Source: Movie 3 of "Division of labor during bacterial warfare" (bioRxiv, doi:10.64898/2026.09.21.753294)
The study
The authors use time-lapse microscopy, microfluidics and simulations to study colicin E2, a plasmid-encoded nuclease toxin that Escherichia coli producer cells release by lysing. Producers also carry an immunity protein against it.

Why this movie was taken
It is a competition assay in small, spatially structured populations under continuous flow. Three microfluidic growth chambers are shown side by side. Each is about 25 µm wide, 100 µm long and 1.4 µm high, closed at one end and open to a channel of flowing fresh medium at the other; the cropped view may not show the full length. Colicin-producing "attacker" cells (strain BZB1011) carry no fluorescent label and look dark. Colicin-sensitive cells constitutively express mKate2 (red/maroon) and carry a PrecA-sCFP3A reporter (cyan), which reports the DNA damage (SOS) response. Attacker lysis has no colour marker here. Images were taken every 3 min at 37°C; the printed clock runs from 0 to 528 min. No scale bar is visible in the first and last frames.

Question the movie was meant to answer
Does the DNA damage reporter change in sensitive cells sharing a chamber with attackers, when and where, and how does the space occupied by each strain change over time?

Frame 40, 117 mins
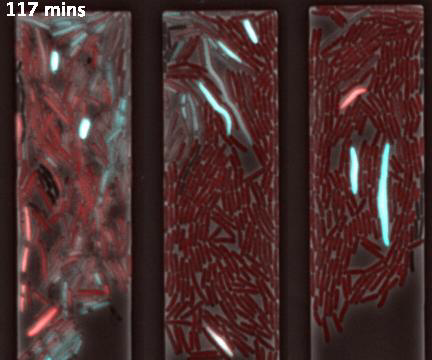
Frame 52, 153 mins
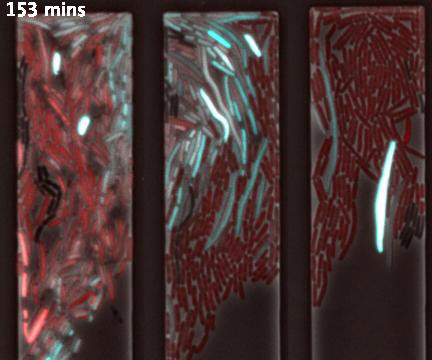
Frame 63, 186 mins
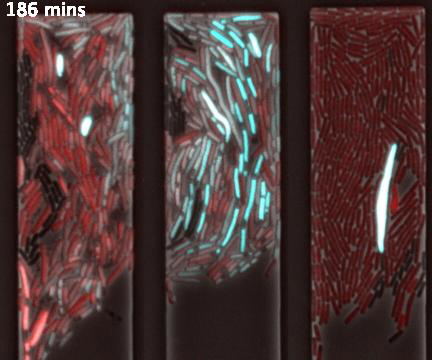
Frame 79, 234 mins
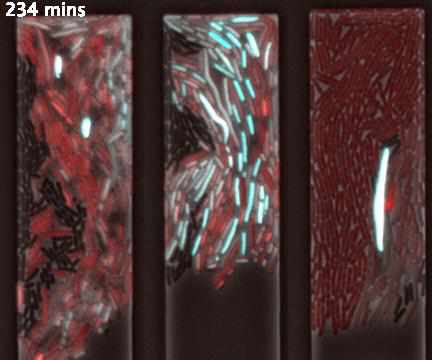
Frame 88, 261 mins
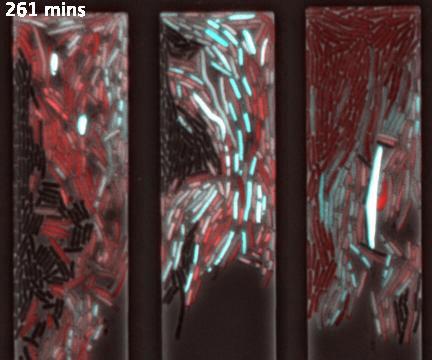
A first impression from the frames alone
Growth and cell contrast fail 10-20 min before the DNA-damage reporter rises. Seen: in the first chamber movement stops and outlines fade through most of the packed sensitive cells by about 90 min, while attackers stay dark and sharp and the other chambers stay crisp. sCFP3A appears only from about 102 min. The third chamber repeats the order at 228-243 and 414-429 min. Known: a DNase colicin is expected to act through DNA damage and SOS, and a fluorescent reporter lags its promoter by expression and maturation time. Inference: a rapid change in cell density, volume or envelope may accompany a heavy dose. It could come from nucleoid loss, from other contents of a lysed producer, or from uptake itself, so contrast loss may be an earlier, label-free sign of a hit than recA induction.

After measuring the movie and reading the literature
Fading cells mostly match the damage reporter's start
Sensitive bacteria in one chamber seem to fade 10-20 minutes before their DNA-damage reporter lights up, but most of the fading coincides with a weak first reporter signal that mixes with red to look grey, although the separate raw images needed to prove this are not available.

The test that would settle this, separate raw phase and sCFP3A images, cannot be run: only a compressed colour merge is available. What follows is the best reading of that merge.

The claim was that sensitive cells stop growing and lose contrast 10-20 minutes before the DNA-damage reporter appears.

The fading itself is real. In chamber 1, 21 of 23 sensitive tiles lose more than a quarter of their local contrast, and the pack slows from 13 to 1 pixels per frame between 75 and 84 minutes. Attackers and walls stay sharp.

The long lead is not supported. Cyan over red looks grey before it looks cyan, so judging onset by cyan colour dates it late. Red minus green/blue removes an equal grey layer. By that measure contrast and reporter onsets differ by a median of 0 minutes in 18 chamber 1 tiles, and only 1 of 18 shows a lead of 10 minutes or more; in chamber 3 at 219-270 minutes the median is 0 in 10 tiles, with 2 such leads. In chamber 1, cells brighten in green/blue (18 to 36) while red and gaps change little, as weak CFP would do.

Movement does not lead either. Of three events that could be timed, the reporter comes before the stop in two and within about a frame of it in one. A fourth could not be measured.

Several measurements go against me. Contrast fell first, by 3-12 minutes, in 8 of 18 chamber 1 tiles, including 5 of 7 lower ones. It led in 3 of 4 late chamber 3 tiles and in 4 of 4 usable chamber 2 tiles. The chamber 2 cases came while cells were still moving, so packing alone can lower the measure, but I did not separate packing from a true change in chamber 1. Gap brightness also dips briefly at 81-87 minutes.

Movie 4 draws no cyan, so its blue channel is close to phase. In 8 of 8 chambers whose red rose, sensitive cells did not brighten in blue. A large loss would have been visible; a small one, or one needing a heavier dose, would not.

The paper already reports PrecA induction and growth arrest spreading within minutes, shows the same grey stage in Figure 5C, and quantifies the separate CFP channel. The nearest study opened, PMC7372221, does not time phase contrast against recA in the passages read.

I conclude that the lead is mainly a display effect on an ordinary reporter rise, about 75% likely. A modest true density change in one chamber remains possible and unproven.

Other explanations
1) True fall in cell density or envelope contrast: about 20% as a contributor in chamber 1, about 5% as main cause. FOR: contrast-first in 8 of 18 tiles, dark patches in gaps, gap dip. AGAINST: as main cause it needs mKate2 to fall by about what phase gains; median lag 0; no brightening in 8 of 8 Movie 4 chambers, although doses may differ.
2) Packing and filament crossing as the cause of early contrast onsets: likely for some tiles. FOR: chamber 2 tiles lose contrast at 117-129 min, 18-30 min before their reporter and while still moving. It was not separated from rival 1 in the lower chamber 1 tiles.
3) Focus or height change: about 3%. AGAINST: attackers and wall edges stay sharp.
4) mKate2 leakage or lysis: about 3%. AGAINST: cell red does not fall and later rises (77 to 96 by 132 min).
5) Mechanical jam rather than growth arrest in chamber 1: open; displacement is not single-cell elongation.

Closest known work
Nearest opened: PMC7372221 (passages). E. coli hit by the DNase colicin E8, imaged by phase, PcolE2-GFP and PI every 5 min. Same: SOS-driven reporter and death after a DNase colicin. Differs: target-cell phase contrast or arrest against recA onset is not in the passages read.
PMC5411026 (passages): colicin E2 producers kill or halt sensitive cells in colonies. Differs: colony scale, no SOS reporter in the sensitive strain in the passages read.
Abstract openings only: PMC12607911, delivered CdiA DNase toxin and heterogeneous sulA expression; PMC3460906, nuclease colicin domains on model membranes.
Left as new: nothing established; only an unproven possible density change in one chamber.

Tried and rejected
High-pass contrast (IQR): drifts with packing before any hit in chamber 2. Change against initial pixel brightness: biased by regression to the mean and failed registration; replaced by local minima and maxima. Single-tile phase correlation: noisy (it gave a stop at 78 min mid-chamber); replaced by multi-patch matching. My earlier three-tile statement that contrast and R-G fall in the same frames was too strong; the 18-tile count shows scatter of -12 to +6 min around 0. Focus loss and repeated frames: rejected.

